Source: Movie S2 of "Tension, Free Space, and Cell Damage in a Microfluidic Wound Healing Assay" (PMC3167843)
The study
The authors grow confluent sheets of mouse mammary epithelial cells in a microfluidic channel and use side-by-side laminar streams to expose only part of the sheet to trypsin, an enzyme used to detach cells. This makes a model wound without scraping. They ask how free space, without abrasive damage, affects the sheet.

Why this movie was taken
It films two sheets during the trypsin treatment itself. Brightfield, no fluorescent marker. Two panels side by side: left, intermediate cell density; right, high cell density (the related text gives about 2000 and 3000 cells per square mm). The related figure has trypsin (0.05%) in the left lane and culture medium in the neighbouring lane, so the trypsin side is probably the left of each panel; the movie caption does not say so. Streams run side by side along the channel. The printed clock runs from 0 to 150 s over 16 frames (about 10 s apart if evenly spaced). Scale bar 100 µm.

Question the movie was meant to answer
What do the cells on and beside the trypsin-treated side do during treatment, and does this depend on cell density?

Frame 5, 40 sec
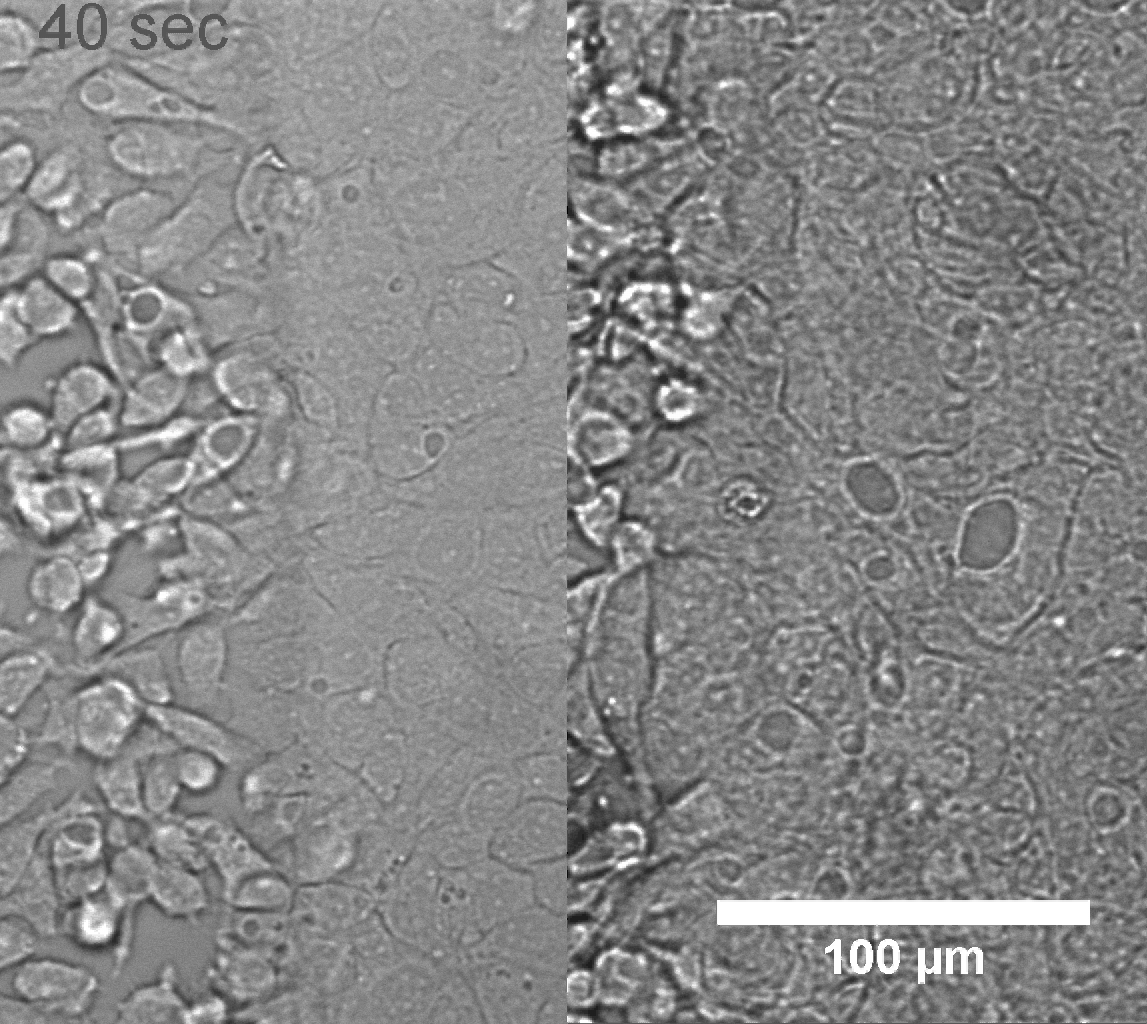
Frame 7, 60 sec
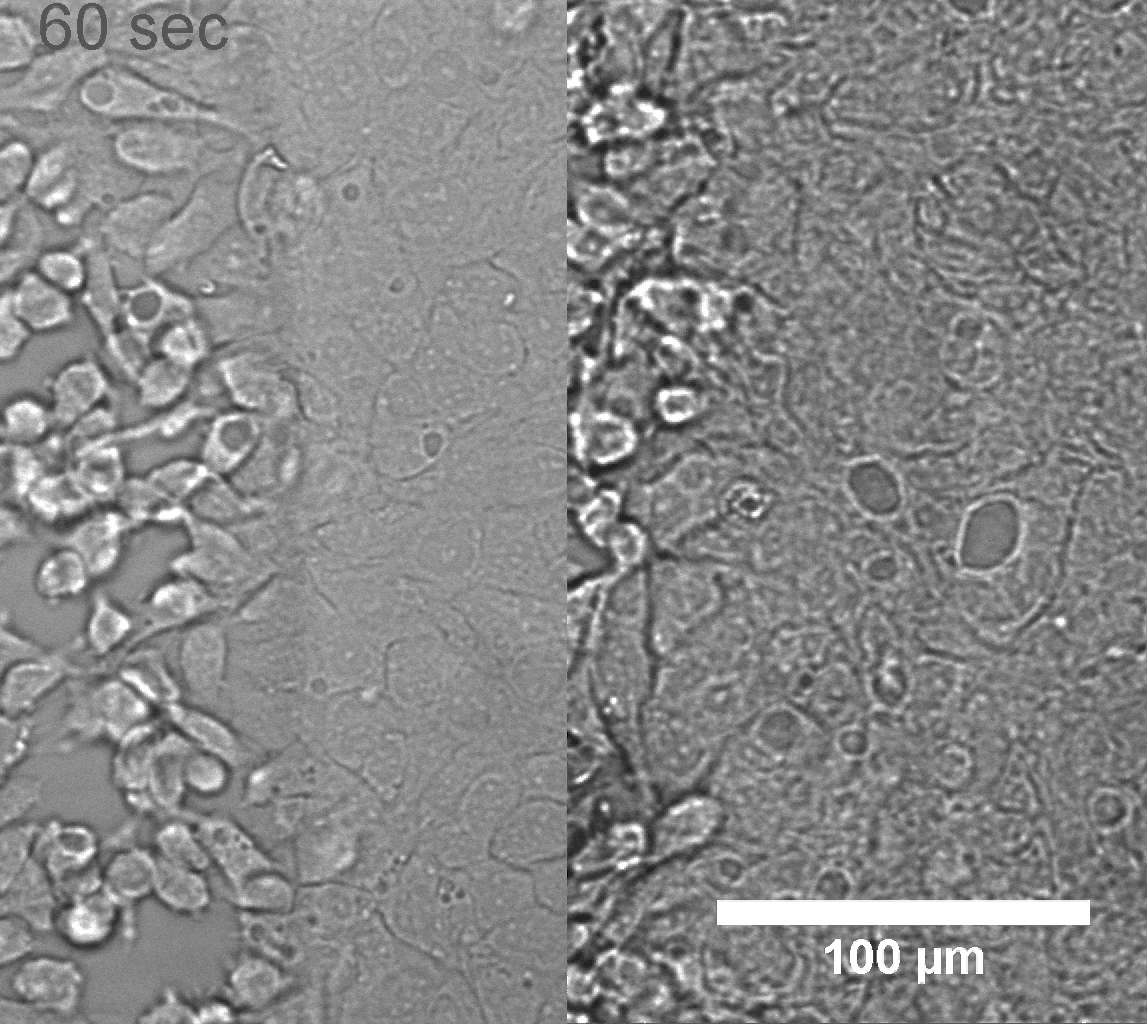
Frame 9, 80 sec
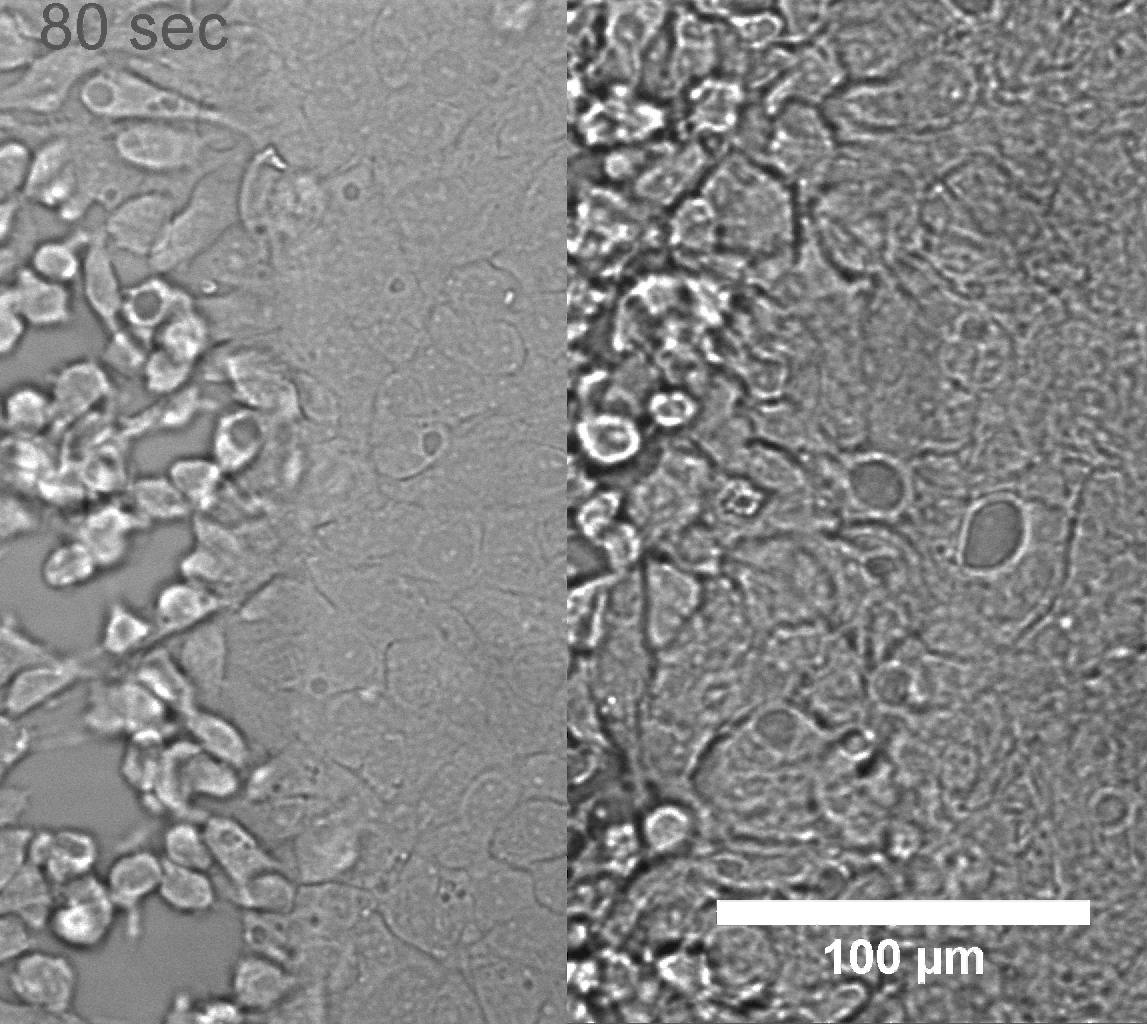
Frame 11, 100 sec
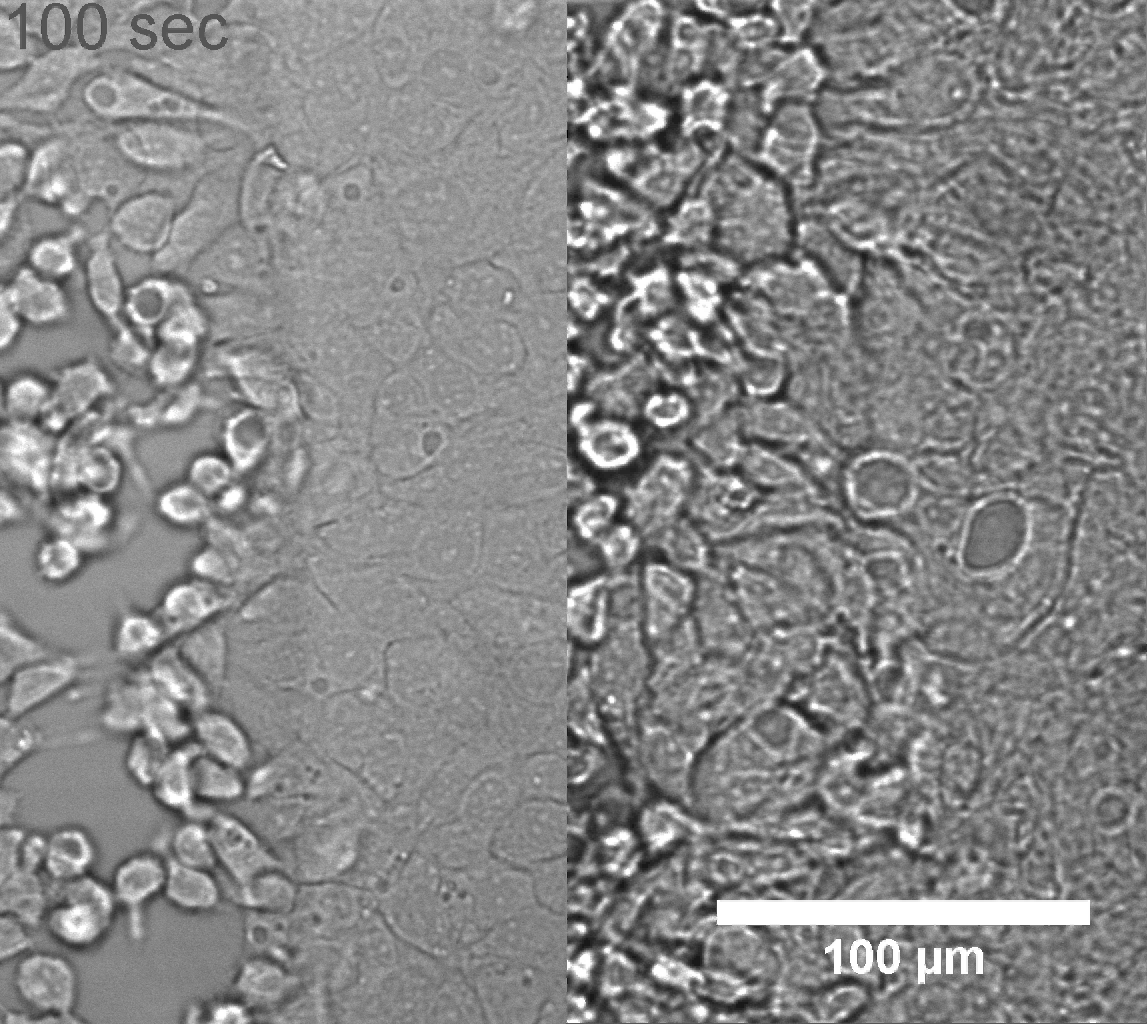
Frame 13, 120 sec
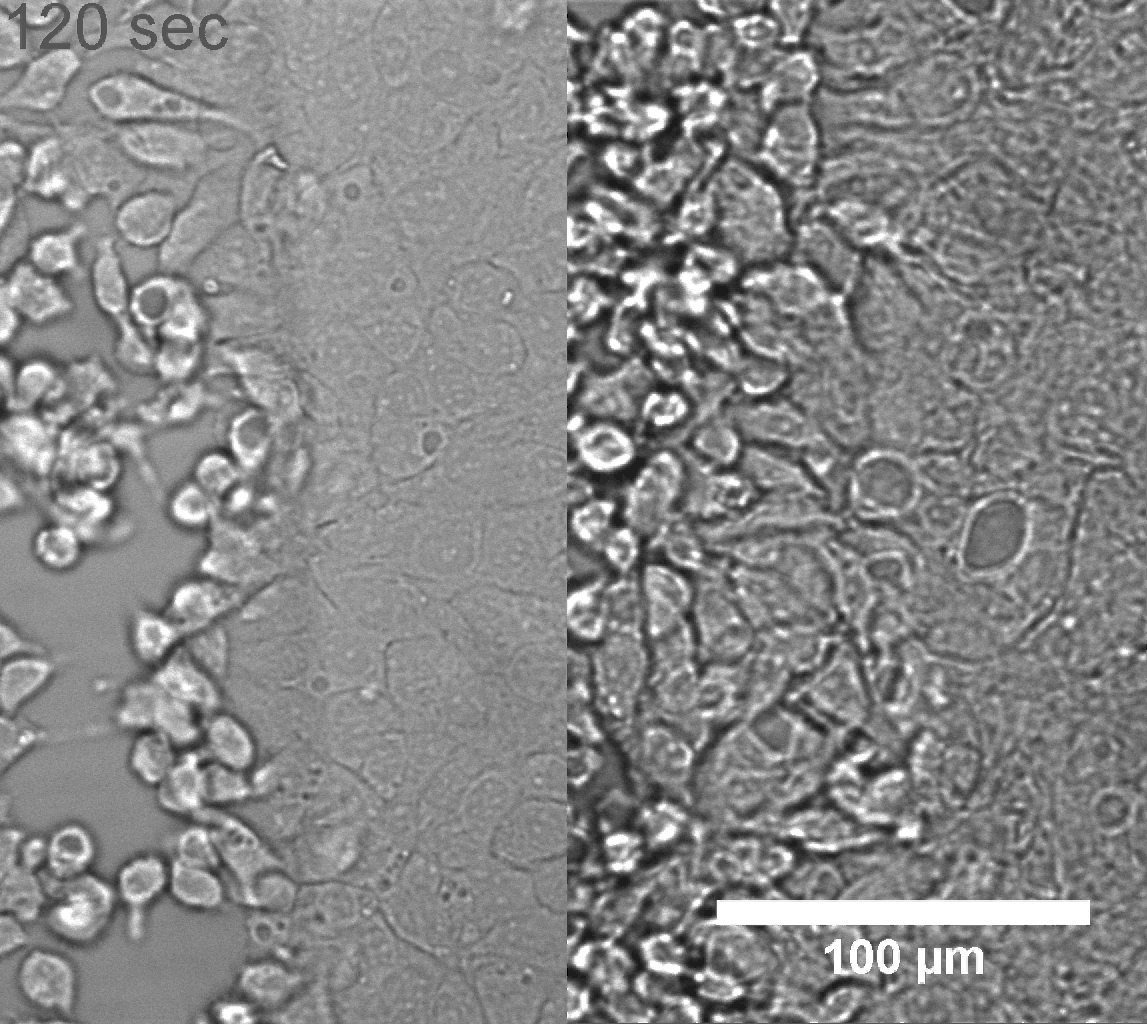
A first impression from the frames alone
The dense sheet seems to fail as a band, with an early crack at its far limit, not row by row from the trypsin edge. Seen: until about 50-60 s only a narrow strip is rounded and the next rows look seamless. By 70-80 s dark borders appear across a band several cells wide, and some of the boldest cracks lie at the band's far limit, at a few separate places that join up by 90-100 s. The edge then stays put to 150 s. Inference: trypsin spreading cell to cell should open rows in order. A jump to a distant line suggests that junctions weaken without visible change until stress concentrates where digested meets intact sheet, and the layer fractures there. The simplest rival is a sideways shift of the trypsin stream at about 60 s.

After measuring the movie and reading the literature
Band failure follows a wandering trypsin stream
In one dense sheet a several-cell band comes apart within about 30 seconds, just after the line that probably marks the trypsin stream's edge swings about 54 µm into the sheet and while it settles beside the final tear line, and the cells let go mostly in order from the trypsin side, so no distant fracture is needed.

What could not be tested comes first: no dye marks the trypsin, frames are 10 s apart, and this is one event in one dense sheet. Cause is therefore inferred.

The first reader saw that the dense sheet stays seamless beyond a narrow rounded strip until about a minute, then opens across a band whose far edge stays put. That part is real. Border contrast rises across 30-80 µm between 60 and 100 s, and some early dark borders lie near 70 µm.

The inference that the sheet skips to a distant line and fractures is not supported. When tension is first released at 50-60 s, tissue beyond about 40 µm moves right together. Band tissue then reverses zone after zone: 60 s at 38-43 µm, 70 s at 48-65 µm, 80 s at 70-75 µm. Within rows 264 pairs are ordered, 245 tied and 6 reversed. Nineteen of 20 rows trend outward, and smaller windows give the same result. The parting line walks from about 38 to 78 µm. Against this, texture onset orders rows only weakly, one patch gains contrast far-first, and the ties leave faster jumps unresolved.

The reader's own rival, a sideways stream shift, has direct evidence. A straight dark/bright line parallel to flow appears in both panels, most likely the refractive edge between trypsin and medium. In the intermediate sheet it stays near 80-90 µm apart from one dip. In the dense sheet it sits at 54-61 µm until 40 s, swings to 86, 103 and 114 µm by 70 s, and settles at 77-81 µm. Seven of eight strips show the 50 s jump and eight of eight agree at 60-90 s, and other baselines give the same path. Shuffled images do not produce it during the swing. Tissue moves only 2-3 µm.

Intact-sheet retraction is nearly absent before 50 s, peaks at 0.68 µm per 10 s during the swing, and nearly stops after 100 s. Reversal ends at 43-75 µm depending on the row, at 70-75 µm in 12 of 20. Line position alone does not set timing: tissue at 38-59 µm lay under it from the start yet reversed late, perhaps because of the calculated mixing zone.

Movie S1 loosens gradually; S10 begins after treatment.

The paper relates S2's larger retraction to density and plots vectors only in the medium zone. It invokes unstable flow for S10; I found no mention for S2. Deliberate shifting of laminar interfaces over cells is established, as is crack growth in stretched monolayers. The event is mainly a flow artefact followed by known tension release. What remains is a caution: in this one movie the density comparison is confounded by unequal stream stability. The separate N=4 tracking in Fig 3F is not refuted.

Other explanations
1. Hidden weakening, then fracture at the digested/intact limit under concentrated stress. For: retraction reaches at least 140 µm; one patch is far-first; about half the pairs are tied, so sub-10 s jumps are possible. Against: 6 to 17 reversed against 264 to 286 ordered pairs, an outward-walking parting line, and a limit beside the new stream position. As main cause about 0.08; as a minor contributor on a stream-set edge about 0.3 (not exclusive). The blebbistatin test was not possible.
2. Stationary stream with cell-to-cell or diffusive spread. For: ordered, slowing front, and delayed reversal at 38-59 µm. Against: the line visibly moved and returned. About 0.04.
3. Stage drift, focus, display scaling or splice. Against: shift below 1 px before 50 s, displacement decays with distance, stable mean, smooth frame change. About 0.01.
4. The line is tissue or illumination. Against: it crosses tissue and returns in nearly all strips. About 0.02.
5. Retraction moved the stream. Against: 2-3 µm of tissue motion cannot carry a 54 µm excursion and return. Below 0.02.

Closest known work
Nearest: PMC3167843 (opened), the same movie: tension-driven retraction, and a general warning of unstable trypsin flow. Left as new: the measured swing in S2, the outward order of opening, and the resulting caution about S2's density comparison.
PMC2653636 (opened, passages): moves the interface of two laminar streams across adherent cells on purpose; pressure changes shift it. Same physics; ionomycin on fibroblasts, deliberate.
PMC9844832 (opened, passages): flow ratios shift a focused stream, including trypsin-EDTA; no tearing analysis in the passages read.
PMC11525174 (opened, passages): stretched epithelial monolayers; most cracks start at free edges, some in the bulk, and run along cell interfaces. Closest fracture result, but no local trypsin.
PMC6934480 (opened, passages): trypsin flow-focusing wounds in fibroblasts; no opening dynamics in the passages read.
PMC9608263 (abstract only, not opened): light refracts at the interface of two laminar streams of different index.

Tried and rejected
- Drift or focus jump: rejected.
- Raw brightness peak as line position: unstable because tissue competes; replaced by a matched filter, rechecked with other baselines and eight strips. With no baseline, frames where the line lies left of the searched region give meaningless positions, as expected, and late frames sit at the search limit.
- Texture half-times: too noisy to order rows; tracks used instead, rechecked with smaller windows because a large window could create false order.
- Line tracking in S1: inconclusive.
- Implants: weaker ones lose to the real line, so they test localisation, not sensitivity.
- S10 as a second case of unstable flow: starts after treatment.
- Searches found no paper on distant fracture of a sheet during local trypsin treatment.

